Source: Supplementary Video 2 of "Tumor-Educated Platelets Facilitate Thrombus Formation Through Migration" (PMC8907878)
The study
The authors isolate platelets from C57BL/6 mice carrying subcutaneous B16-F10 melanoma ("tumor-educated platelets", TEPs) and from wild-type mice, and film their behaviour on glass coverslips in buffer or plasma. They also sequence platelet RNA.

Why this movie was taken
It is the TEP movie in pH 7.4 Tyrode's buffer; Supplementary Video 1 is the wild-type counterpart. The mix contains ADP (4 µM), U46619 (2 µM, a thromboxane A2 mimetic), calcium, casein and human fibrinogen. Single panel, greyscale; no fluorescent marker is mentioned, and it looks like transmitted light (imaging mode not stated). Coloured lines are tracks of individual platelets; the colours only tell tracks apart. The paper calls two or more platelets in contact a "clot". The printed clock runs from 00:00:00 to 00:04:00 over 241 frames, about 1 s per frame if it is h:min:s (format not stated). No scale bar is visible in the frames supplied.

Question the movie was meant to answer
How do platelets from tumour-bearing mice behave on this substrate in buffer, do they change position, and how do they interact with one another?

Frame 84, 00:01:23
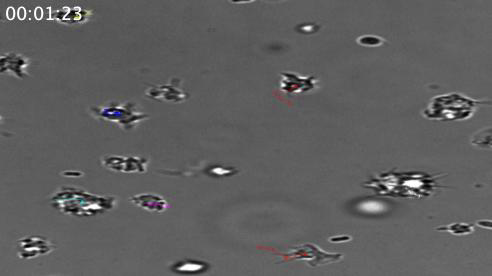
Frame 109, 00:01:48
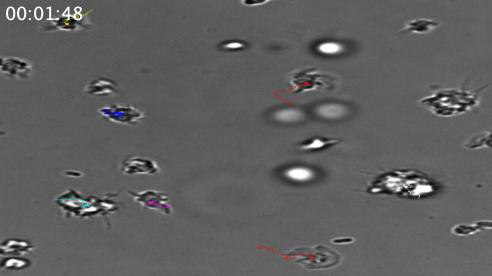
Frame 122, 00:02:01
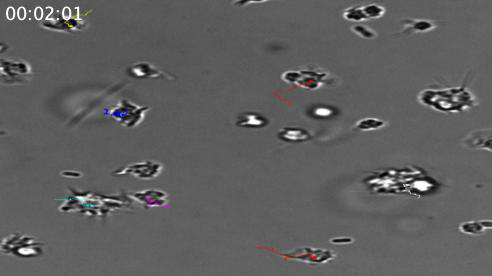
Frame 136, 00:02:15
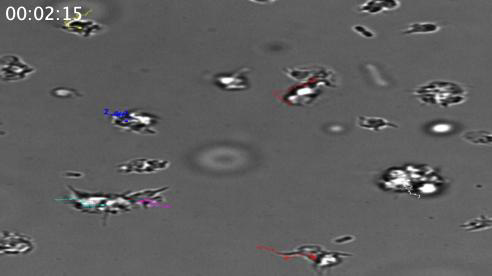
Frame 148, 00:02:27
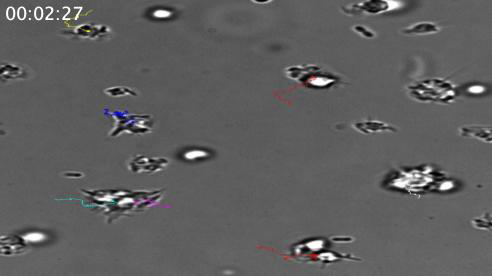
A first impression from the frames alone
A clot may expel one bright member as it compacts, then take it back. Seen: a bright spot lies inside the aggregate at 1:01-1:23, is at the right edge by 1:48-2:01, bulges past the outline from 2:10 while the rest becomes rounder, and by 2:59 is a smooth bright ball on a narrow neck. By 3:31 the ball is gone and a ragged part of the rim lies in its place. No floating body is seen delivering it. Established: contracting thrombi can move weakly contractile, procoagulant platelets to their surface. Inference: this may be mechanical sorting, with a poorly coupled member squeezed out as its neighbours contract. The later loss of the ball argues against a permanently ballooned procoagulant cell, so reversible exclusion of a temporarily weakly adhesive platelet would be the newer possibility. The lobe could also have sat on top of the aggregate, slid off and later sunk into focus.

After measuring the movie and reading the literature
Loose platelet slips off clot, then settles
In one clot of one movie, a bright member moves to the edge, hangs and swings beside it, and then fades to a ragged rim; this looks like a loosely held platelet settling onto the glass, but its height and any squeezing by the clot were not tested.

Three tests that would decide the matter cannot be run on this movie: a z-stack, an identity marker and a contraction inhibitor. What follows is one event in one clot.

A bright spot is present in the clot by frame 46, stays inside until about 104, reaches the right edge by 105-122 and projects as a ball from about 130. It fades to a ragged rim at 207-211. No arriving body is seen in frames 100-147. Identity is less certain at 168-175, when a second, dark-rimmed profile lies beside it.

Did compaction push it out? After correcting the 1.78-fold horizontal stretch (inferred from the paper's square panels), distance from the core centre rose from 4.2 to 12.1 px between frames 62-72 and 123-129 while core hull area went from 994 to 1052. The early slide came without shrinkage. From 130-137 to 148-157 the hull fell from 1141 to 911 and the core grew rounder. Protrusion correlates with smaller area (rho -0.69, frames 105-166) and lower aspect ratio (-0.63, frames 62-206), which favours the first reader; but a departing lobe shrinks the hull by itself, and frames are not independent. The ball then came in to 9.9 px and went out again to 18.3, with nearly threefold larger steps. That looks like swinging rather than one expulsion.

Was it taken back? As it faded it was still 70% outside the core hull, so return into the clot is not shown. Settling on the glass fits better. In 4 landing events that I viewed, not a systematic sample, bright bodies became ragged in place (frames 128-132; 4-10, 7-14 and 34-46), and one flat body became bright on joining another clot and textured again. Brightness here most likely reports height. Against this, bright members of the lower red clot stay bright through most later views, and the lobe is larger and darker-haloed than free bodies.

My reading, at about 65%, is a loosely held member slipping off the clot's flank and settling. Bright balls also perch on wild-type platelets in Video 1, so nothing points to a tumour effect; no other movie repeats the sequence (0 of 5, viewed at intervals).

The paper prints this clot with its ball in Figure 1Eb at '30 min' without describing it. Its labels imply about 11 s per frame, so durations are unsafe. No paper besides the source was opened; six title-and-abstract searches found no match.

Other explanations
(a) Contraction squeezes out a weakly coupled member, later re-admitted: about 15%. For: protrusion coincides with a smaller and rounder core at 138-157 (rho -0.69 and -0.63; -0.46 for 10-frame changes). Against: the offset rises threefold before frame 130 while the hull does not shrink (994 to 1052); the later hull loss is partly geometric; the excursion repeats; the lobe is still 70% outside the core hull as it fades. Untested: no inhibitor or contractile marker.

(b) Two members exchanging brightness, or a free platelet substituting: about 15%. For: second profile at 168-175 and free platelets near the clot from about 175. Against: steady appearance in frames 100-147, viewed contiguously.

(c) Procoagulant ballooning: under 5%. The ball becomes a ragged rim by 211, not expected of a ballooned platelet (established knowledge); no annexin V or calcium dye.

(d) Drift or splicing: under 1%. Whole-field refocusing is unlikely by eye, since neighbouring attached platelets stay sharp; it was not measured.

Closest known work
Nearest paper opened: PMC8907878 (the source). Same: this very clot with the ball is printed in Figure 1Eb, and clots are said to form before attachment. Different: the ball, its swinging and its fading are not described. What is left as new is only that description of one event.

From search results only, not opened: PMC10877441 (blebbistatin and platelet contractility) bears on rival (a), and its abstract opening does not report a member leaving and rejoining. PMC8910683 (procoagulant COAT platelets, loss of aggregating properties) bears on rival (c). PMC8745592 (Syk, core and shell thrombus stability under shear) concerns outer platelets under flow. PMC13385270 (platelet-derived tethers) concerns tethers to leukocytes or endothelium under flow.

From memory only, a lead and not a test: a report that clot contraction moves procoagulant platelets to the thrombus surface; searches 32, 36 and 37 did not return it.

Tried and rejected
Needed but impossible here: z-stack, identity marker, blebbistatin. Tool calls were exhausted at a check, so a systematic count of all landings, which would give the 4 seen a denominator, was not run.

First segmentations were rejected: passing rings merged with the clot, and cutting out the lobe removed body area. The replacement core hull still loses area when the lobe leaves and is contaminated at 177-192. A check failed on a missing position and was rerun. The rod in a check could not be tracked; the fixed dot was used. Other movies were checked by eye, not counted. The likeness to free bodies is partial: the lobe is larger and has a darker halo.

